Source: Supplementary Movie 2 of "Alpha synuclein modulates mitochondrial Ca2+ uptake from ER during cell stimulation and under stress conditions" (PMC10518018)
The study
The authors express human alpha-synuclein, a protein linked to Parkinson's disease, or variants of it in cultured cells with little or none of their own, and measure mitochondrial calcium during stimulation and after mitochondrial toxins.

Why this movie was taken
It is the control without alpha-synuclein. RBL-2H3 cells (rat mast cell line) were co-transfected with empty pcDNA vector and mito-GCaMP6f, a calcium sensor in mitochondria (green, brighter when mitochondrial calcium rises). They were sensitized with anti-DNP IgE, then given a deliberately low, sub-optimal dose of antigen (DNP-BSA, 1 ng/ml). Later a high dose of the calcium ionophore ionomycin (5 µM) was added as the reference for normalizing the signal. Single-panel confocal field of about 25 cells, 40x water objective. The printed clock counts seconds from antigen addition; the usable frames run from 24 to 378 s, and the label names the latest addition. Scale bar 50 µm.

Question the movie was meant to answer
How does the mitochondrial calcium signal in control cells behave over time after antigen and after ionomycin, and do cells differ?

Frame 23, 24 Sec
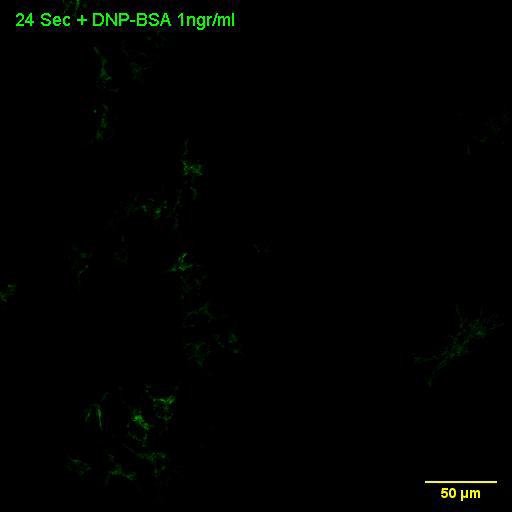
These RBL-2H3 mast cells carry IgE on their FcεRI receptors, and multivalent DNP-BSA cross-links it. In mast cells generally, cross-linking activates Lyn and Syk, then PLCγ, whose product IP3 releases calcium from the ER; store depletion then opens Orai channels at the plasma membrane. Mitochondria near these sites take up calcium through the uniporter, driven by their membrane potential, and return it more slowly through exchangers such as NCLX. Mito-GCaMP6f reports the balance of the two inside the matrix. With empty vector instead of alpha-synuclein, the cells show how this coupling runs by itself, and the low antigen dose should leave room to see which cells cross the threshold. Ionomycin later bypasses the receptor to give each cell a reference response.

At 24 s the matrix is still close to rest in most cells: the sensor is just bright enough to trace branching mitochondria around dark areas that are probably nuclei, and, in one elongated cell lying apart, threads running out into its processes. Some cells in the lower cluster are moderately brighter than their neighbours, which could mean higher matrix calcium or greater sensor expression. One cell stands out. The star-shaped cell just below the middle group was almost invisible at 22 s and has several times more signal now, so it has just switched on, either as a very early antigen responder or spontaneously. The others show no surge, which fits the delay expected while weak receptor signalling builds up.

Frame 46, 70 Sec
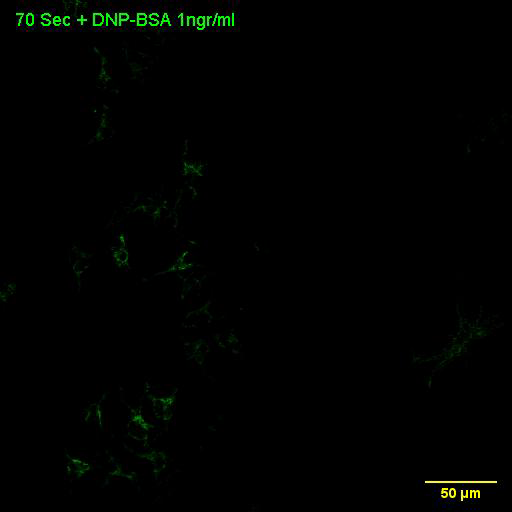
More mast cells now cross the response threshold, and they do so one at a time. The star-shaped cell that lit up at 24 s keeps its modest signal throughout. A cell at the edge of the lower cluster is next: it roughly doubles between 48 and 52 s, holds, and starts a second step at 70 s. A cell in the middle group, barely detectable through 58 s, then brightens many-fold between 60 and 64 s and stays bright at 70 s, its mitochondria lit all around the dark, probably nuclear, centre. Most other cells, including direct neighbours, stay near their starting level.

A rise along most of one cell's visible network, with no matching change next door, points to calcium entering that cell's matrix rather than a focus shift. Probably IP3-driven ER release, perhaps with early Orai entry, has raised calcium near the uniporter; spontaneous activity cannot be excluded. The middle cell's dimness at rest therefore reflected low matrix calcium, not simply missing sensor. Differences in bound IgE, receptor number or store content could explain why so few cells respond yet.

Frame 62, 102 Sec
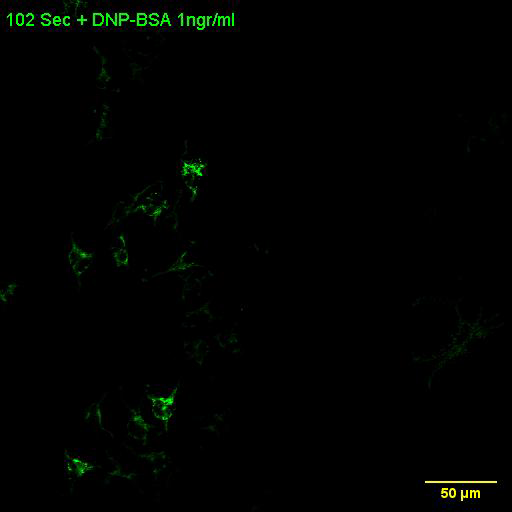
More mast cells are now recruited, mostly one at a time, and each switches on abruptly and often in more than one step. In the middle group, the cell beside the earlier responder brightens between 76 and 80 s; a lower-cluster cell follows at 84-86 s and another middle-group cell at 88-90 s. The uppermost cell of that group, after a small step at about 85 s, almost triples between 100 and 102 s, and in the same 2 s the lower-cluster cell steps up again by half. The order jumps between separate groups, favouring cell-specific delays over a spreading wave, though local paracrine influence is not excluded.

Steps completed in about 2-4 s after a long wait suggest a threshold: IP3 receptors release ER calcium regeneratively, and in other cells MICU1 keeps uptake through the uniporter negligible until nearby calcium exceeds about 1 µM, with MICU2 raising that threshold [PMC7349584]. The responders then stay raised rather than spiking; the cell that lit up at 60-64 s has, if anything, brightened a little. GCaMP6f is too fast to explain that persistence, so uptake probably continues, perhaps fed by Orai entry, or efflux is slow. The lower-cluster edge cell has climbed in steps, at 70-72 and 86 s, to a level it now holds. The isolated elongated cell and many others remain near rest.

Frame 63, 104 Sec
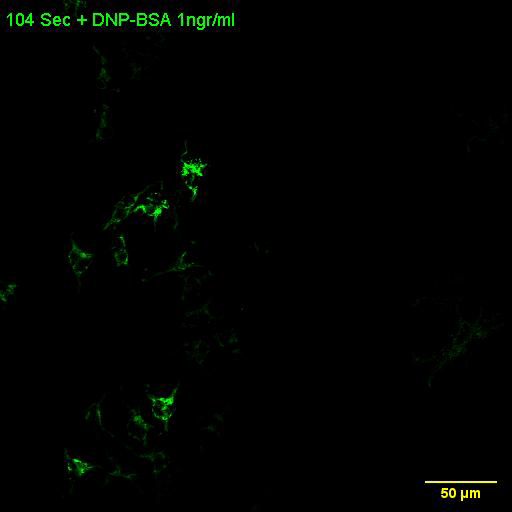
A further burst of mitochondrial calcium uptake occurs within 2 s in three neighbouring mast cells of the middle group. The uppermost cell, already surging, brightens again, and the rise begins to reach mitochondria at the base of its thin upper process. Just below it, a moderately raised cell more than doubles, and the dim cell apparently touching it lights up along most of its network. A steep increase in an already raised cell probably reflects renewed or stronger ER release, or calcium crossing the uniporter's gating threshold.

The other earlier responders in the middle group and the lower cluster stay roughly level, and the isolated elongated cell remains near rest, which argues against a field-wide focus or illumination change. The near-simultaneous rise in the adjoining pair slightly weakens my case for purely independent delays: contact or released ATP could have linked them, and any overlap between the cells blurs their boundary. Yet a small cell well apart, at the edge of the field, also steps up between 100 and 104 s, as a lower-cluster cell did at 102 s. Cells that far away cannot be linked by contact, so coincidence, or a shared time at which many cells approach threshold, is at least as likely.

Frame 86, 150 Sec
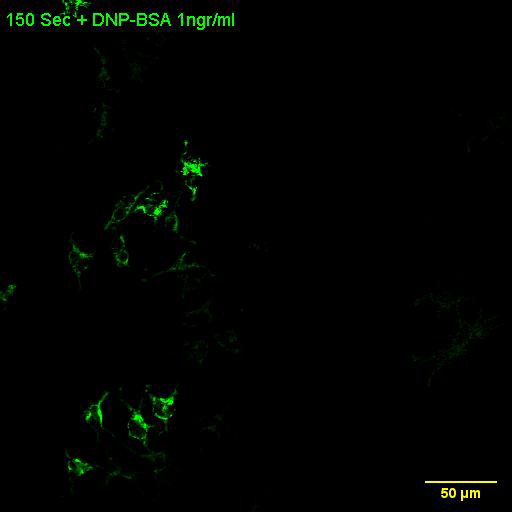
Low-dose antigen keeps recruiting mast cells, and the new responders again switch on within seconds and then hold. Three cells in different parts of the field rise between 110 and 114 s: the left-hand cell of the lower cluster goes from faint to bright along its network and into its process, a nearly invisible cell below the adjoining pair in the middle group rises modestly, and a cell at the upper edge of the field steps up, then again at 126 s. The lower-cluster cell lying between two responders shows only a small step at 124 s, then doubles between 138 and 140 s around its probable nucleus.

That cell's long wait beside an active neighbour argues against a simple spreading wave, as does the near-simultaneous rise of three cells that do not touch. Both favour cell-specific thresholds, probably set by how fast each builds up IP3. Most responders, including those in the middle group, hold their signal, the left-hand cell for about 40 s, so uptake probably continues to balance efflux, plausibly sustained by Orai entry. In RBL cells uptake by the uniporter in turn supports the Orai current [PMC7318671]. The isolated elongated cell and several others still stay near rest, as expected if this dose leaves some cells below threshold.

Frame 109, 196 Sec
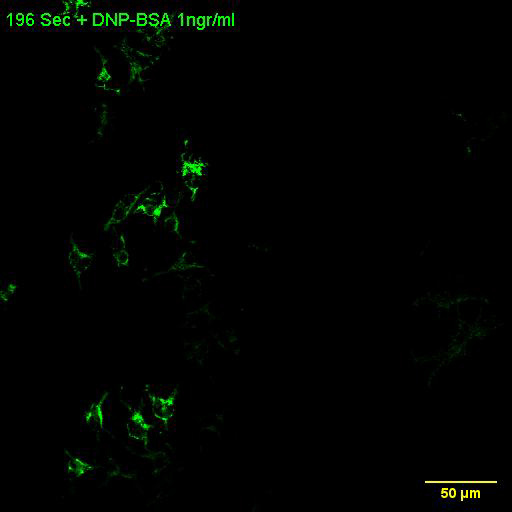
The responding mast cells hold a raised matrix calcium plateau, and after a quiet stretch a new group is recruited. From 150 to 180 s no further cell clearly switches on, while the middle-group and lower-cluster responders stay roughly level. Some have now held for over 90 s, so uptake and efflux are probably near balance, with Orai entry a plausible source.

Recruitment then resumes among the upper cells. A cell near the upper edge lights up by 188 s, and by 196 s two faint neighbours have brightened along their networks and into thin processes. This clustering, in an order that could reflect local spread, strengthens the case for paracrine help, perhaps by ATP, which mast cells can release. Yet the cell just below stays dim, so its own threshold still matters, and coincidence remains possible.

At the far side, a faint cell gains only isolated bright spots, perhaps local uptake by a few mitochondria or slight movement into focus. The elongated cell remains near rest.

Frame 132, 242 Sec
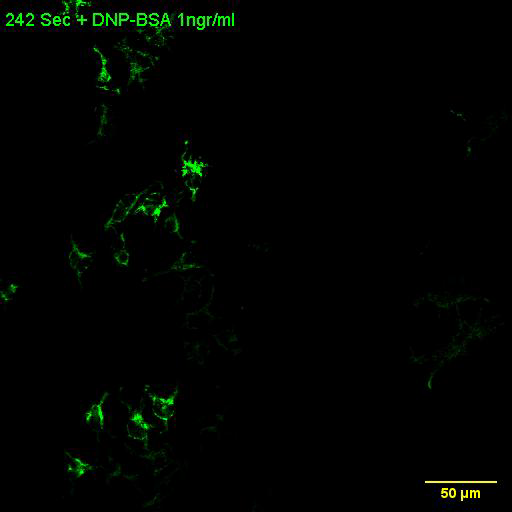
The responding mast cells mostly keep their raised matrix calcium, while the sub-optimal antigen dose now adds only local or modest increases. The long-standing responders in the middle group and lower cluster change little over 46 s, some having stayed raised for over two minutes. So long a plateau fits continued uptake matched by NCLX efflux, probably fed by Orai entry, although slow efflux alone could contribute, and a sensor near its ceiling would hide small swings.

Between 212 and 220 s one of the responding upper cells steps up again, and mitochondria along its upward process brighten with its body and stay bright. This second step suggests renewed ER release or stronger entry in a cell already above threshold. The dim cell just below it has not followed by 240 s and shows only the first slight rise at 242 s, about 50 s after its neighbours, which weakens the case for fast paracrine spread. At the far end of the lower cluster a nearly invisible cell gains a faint network at about 202 s.

In the isolated elongated cell, the tip of one process brightens at about 234 s and remains so at 242 s, while the rest of its network stays near rest. This is probably confined uptake beside a local calcium source, though a mitochondrion moving into focus could look similar.

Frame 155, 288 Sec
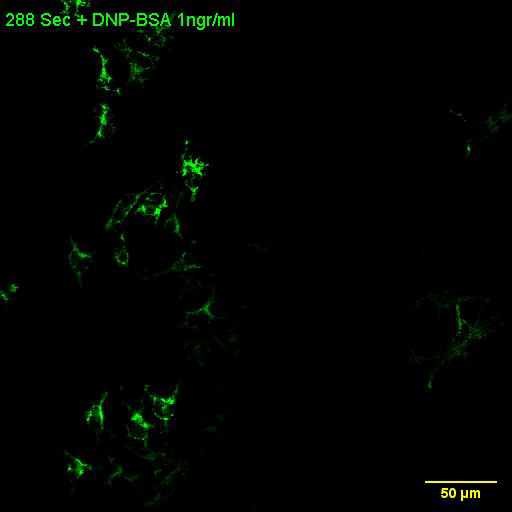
Nearly five minutes after antigen, low-dose signalling is still recruiting mast cells, including some that had looked like non-responders. The dim cell just below the upper responders doubles between 242 and 246 s, holds, then doubles again between 274 and 278 s, brightening along its whole length and into its lower process. It starts about 50 s after those neighbours, which fits a long cell-specific delay, probably slow IP3 build-up, better than fast paracrine relay. A faint cell in the column below the middle group follows the same pattern, with steps at 252-254 and 274-276 s that together raise it about fivefold. "Near rest" at this dose therefore often meant late, and cells often climb in stages, as if successive ER releases each added to the matrix load.

The isolated elongated cell also takes a wider step. Between 252 and 256 s a thread of mitochondria in a second process lights up strongly, and the cell body and branched end roughly double with it. A rise over so much of the cell within 4 s suggests that calcium release has spread beyond the process tip, although mitochondria moving into focus could contribute. A far-side cell rises over the same seconds, and faint lower-cluster cells brighten modestly by about 282 s.

Established responders mostly hold their plateau, so uptake and efflux probably remain near balance.

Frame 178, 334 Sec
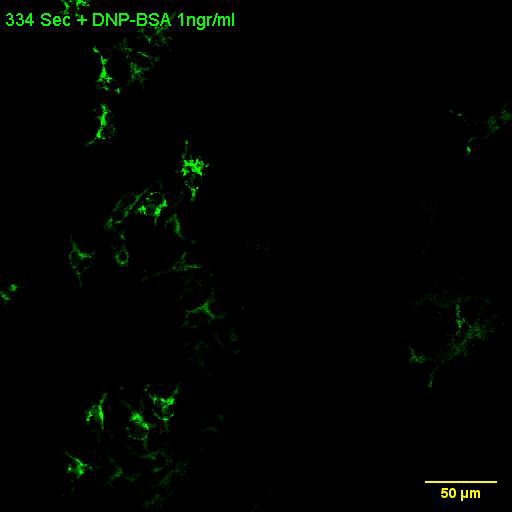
The mast cells have settled into a mixed state: no resting cell clearly switches on in these 46 s, and those already recruited hold their raised matrix calcium or climb a little further. The cell below the upper responders steps up again, by about a fifth, between 324 and 330 s; the late cell in the column below the middle group gains a little by 298 s, and a faint lower-cluster cell by 304 s. The early middle-group responders have now stayed up for almost four minutes or longer. Uptake and NCLX efflux are therefore probably still near balance in these, although in the brightest cells a sensor close to saturation could hide further changes.

The isolated elongated cell continues to climb unevenly. Its branched end gains about a quarter between 308 and 316 s, and mitochondria at the end of another process brighten sharply between 328 and 332 s, while much of the network changes little and the first process tip to respond looks somewhat fainter. Processes lighting up at separate times support local calcium sources feeding nearby, poorly connected mitochondria, on top of releases that reach more of the cell. Mitochondria moving into focus remain an alternative. Faint cells elsewhere still show little response, leaving their capacity for uptake to be tested by ionomycin.

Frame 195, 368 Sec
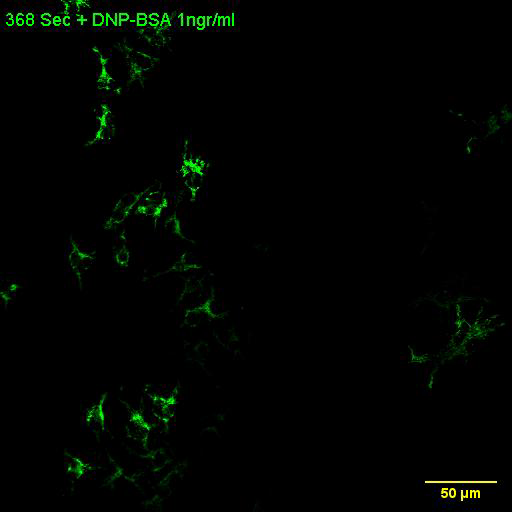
The isolated elongated mast cell takes another broad step. Between 334 and 340 s its branched end brightens by about half and its body by about a quarter, and both are still raised at 368 s. The previously lit thread and process ends keep their signal, and the first tip to respond brightens again by 356 s, while the faint network beside the cell barely changes. As with its rise at 252-256 s, so wide a change within 6 s makes mitochondria drifting into focus a weaker explanation, though a slight shift of the cell could add to it. ER release reaching much of this cell looks likely, perhaps repeated as local calcium sources bring it to threshold again.

The established responders elsewhere mostly hold their plateau, so uptake and efflux are probably still near balance. Two late cells in the column below the middle group gain slightly at about 360 s, and one faint lower-cluster cell rises modestly at 366 s. Over six minutes, low-dose antigen has thus produced abrupt, late and stepwise responses, and a few cells remain dim, including two at the lower end of that column.

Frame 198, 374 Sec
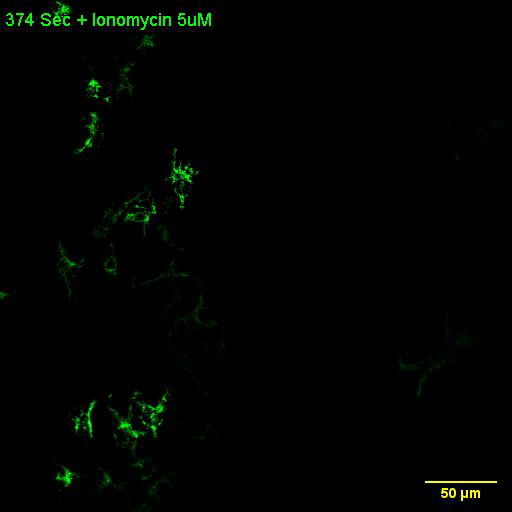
Ionomycin has now been added, bypassing FcεRI, but the mast cells show no clear ionomycin-driven rise in matrix calcium yet. The drug ferries calcium across the plasma membrane and out of the ER, and the uniporter must then take it up. At most a few seconds after addition, mixing and this loading are probably incomplete.

The fading in the isolated elongated cell, the far-side cells and parts of the middle group should not be read as calcium efflux: the addition displaced the field and the focal plane. The lower cluster fades at 370 s, almost every cell vanishes at 372 s, and most return by 374 s with different parts of their networks visible. NCLX efflux and re-uptake would hardly empty and refill a whole field of cells so fast. Weak cells in the column below the middle group are even fainter than before the addition, as expected of a missed plane. The brightest antigen responders still carry strong signal, so their raised matrix calcium probably persists into the ionomycin phase. One lower-cluster cell looks brighter, but early loading cannot be separated from refocusing.

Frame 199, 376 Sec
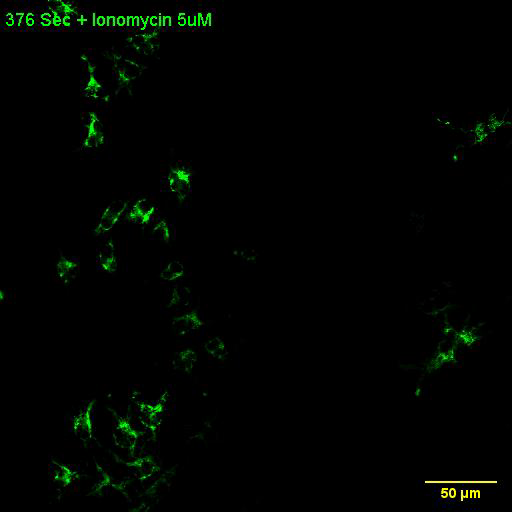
The control mast cells appear to be starting to load calcium through ionomycin, although this 2 s change also includes a jump of the focal plane to a higher level inside the cells. Threads and a starburst of mitochondria, typical of the flat layer near the cell base that was imaged during the antigen phase, give way to networks wrapped around dark, probably nuclear, centres. The isolated elongated cell and the far-side cells regain strong signal at once, supporting the earlier view that their fading was not NCLX efflux.

Refocusing alone probably does not explain everything. The strong antigen responders only return to about their level at 368 s, while the far-side cell reaches about twice its earlier signal and the body of the elongated cell about one and a half times. Several faint cells between the middle group and lower cluster now show perinuclear networks together, brighter than at any time after antigen and unlike the staggered antigen onsets. A shared, receptor-independent stimulus would produce that, as ionomycin raises cytosolic calcium and the uniporter takes it up. They at least contain sensor, so missing expression does not explain their weak antigen response. They remain dimmer than the strongest responders, and a few cells are barely visible, so loading is probably incomplete or sensor levels differ.

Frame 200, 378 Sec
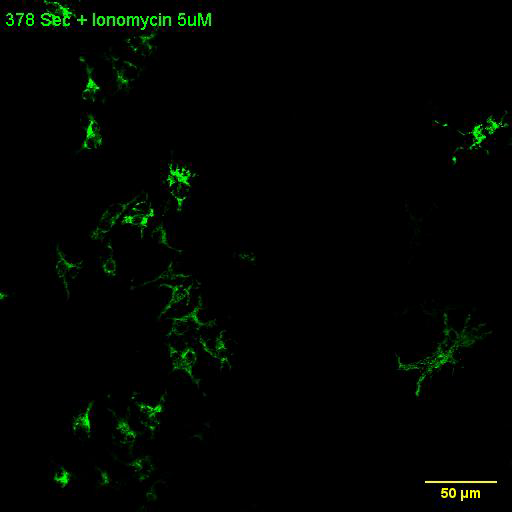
The weak antigen responders now show a clear ionomycin response. The focal plane has returned close to the flat basal layer imaged during the antigen phase, at least in the middle of the field, so the same networks can be compared: faint cells between the middle group and lower cluster are about six times brighter than at 368 s, out to the ends of their long processes. The body of the elongated cell has more than doubled, and the far-side cell has risen nearly fivefold, though focus may add to that. These cells brighten together within about 4 s, as expected when ionomycin raises cytosolic calcium everywhere and the uniporter loads the matrix without any need for FcεRI. Their silence after antigen therefore reflects weak receptor signalling or release, not an inability of their mitochondria to take up calcium.

Strong antigen responders at the same height stay within a few per cent of their earlier level. Either antigen had already filled their matrix about as far as ionomycin can, or the sensor is near saturation. Lower-cluster cells shrink to compact patches because that part of the field is still out of its earlier plane, so they cannot be judged yet. A few cells stay barely visible, probably from low sensor expression.

The usable frames end before a stable ionomycin maximum. The firm results are staggered, mostly abrupt, sustained antigen rises that differ strongly between cells, and an ionomycin rise that is large where antigen had done little.

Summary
In these control RBL-2H3 mast cells, antigen cross-links IgE on FcεRI. From other work, this drives PLCγ, IP3, ER calcium release and Orai entry; the uniporter loads mitochondria and NCLX empties them. Mito-GCaMP6f shows only the matrix result. At 24 s the matrix was near rest, except in one star-shaped cell that had just switched on. Cells then responded individually: a lower-cluster edge cell from about 50 s, a middle-group cell at 60-64 s, several more by 104 s, other lower-cluster cells between 84 and 140 s, upper cells at 186-194 s, and late cells in two steps at 242-254 and 274-278 s. Single steps took 2-4 s, suggesting a threshold in ER release or uniporter gating, and many cells climbed in two or three. Most then held a plateau, some for over four minutes, probably because uptake balanced efflux or the sensor was near its ceiling. The isolated elongated cell mixed local rises (234, 328-332 s) with broader ones (252-256, 334-340 s). At 378 s, after ionomycin, weak antigen responders were about six times brighter than at 368 s, while strong ones had barely changed.

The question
The movie answers most of it. After antigen, control cells show staggered, mostly abrupt and sustained matrix calcium rises that differ strongly in delay, size and pattern (compare 24, 104, 242 and 368 s). A few stay dim until ionomycin. After ionomycin, the weak responders load together within about 4 s, independently of the receptor. Strong responders hardly rise, so antigen had already brought them near their ionomycin level, or the sensor saturates. The addition moved field and focus from 370 to 378 s. Frames beyond the narrated stretch support this reading: with the field steady from 384 s, the weak cells are still about sixfold up and the strong ones about 10% up, followed by a slow decline to 438 s. Measured across the field, the antigen rise was about 60% of the ionomycin rise, although the authors describe this control as showing little uptake. In their companion field with wild-type alpha-synuclein it was about a quarter. With one field of each and no matching of cells or sensor levels, the movie cannot show that protein's effect.

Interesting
1. The elongated cell's mitochondria responded in separate places (a process tip at 234 s, another process end at 328-332 s) as well as over much of the cell (252-256 and 334-340 s). Local calcium sources may feed poorly connected mitochondria between wider ER releases. I am moderately sure; focus could contribute. Image cytosolic and matrix calcium together in z-stacks, with and without IP3 receptor block.

2. Some neighbours rose close together (the adjoining pair at 102-104 s, upper cells at 186-194 s), though others nearby waited. Contact or ATP may advance cells already near threshold. My confidence is low: cells far apart also stepped together (100-104, 110-114 s), and the clustering of steps was only slightly greater than chance. Add apyrase or P2 receptor blockers, use fast perfusion, and compare neighbour timing with shuffled onsets in more fields.

3. Two of the weak cells between the middle group and lower cluster, and the elongated cell, dim by roughly 10-20% between 24 and 104 s, while other cells that had not yet responded stay level. Resting matrix calcium may fall in some cells, perhaps through efflux or altered membrane potential. My confidence is low; focus drift or bleaching could explain it, though uniform bleaching fits poorly. Record a longer pre-antigen baseline with a calcium-insensitive matrix marker and TMRM, plus a no-antigen control.

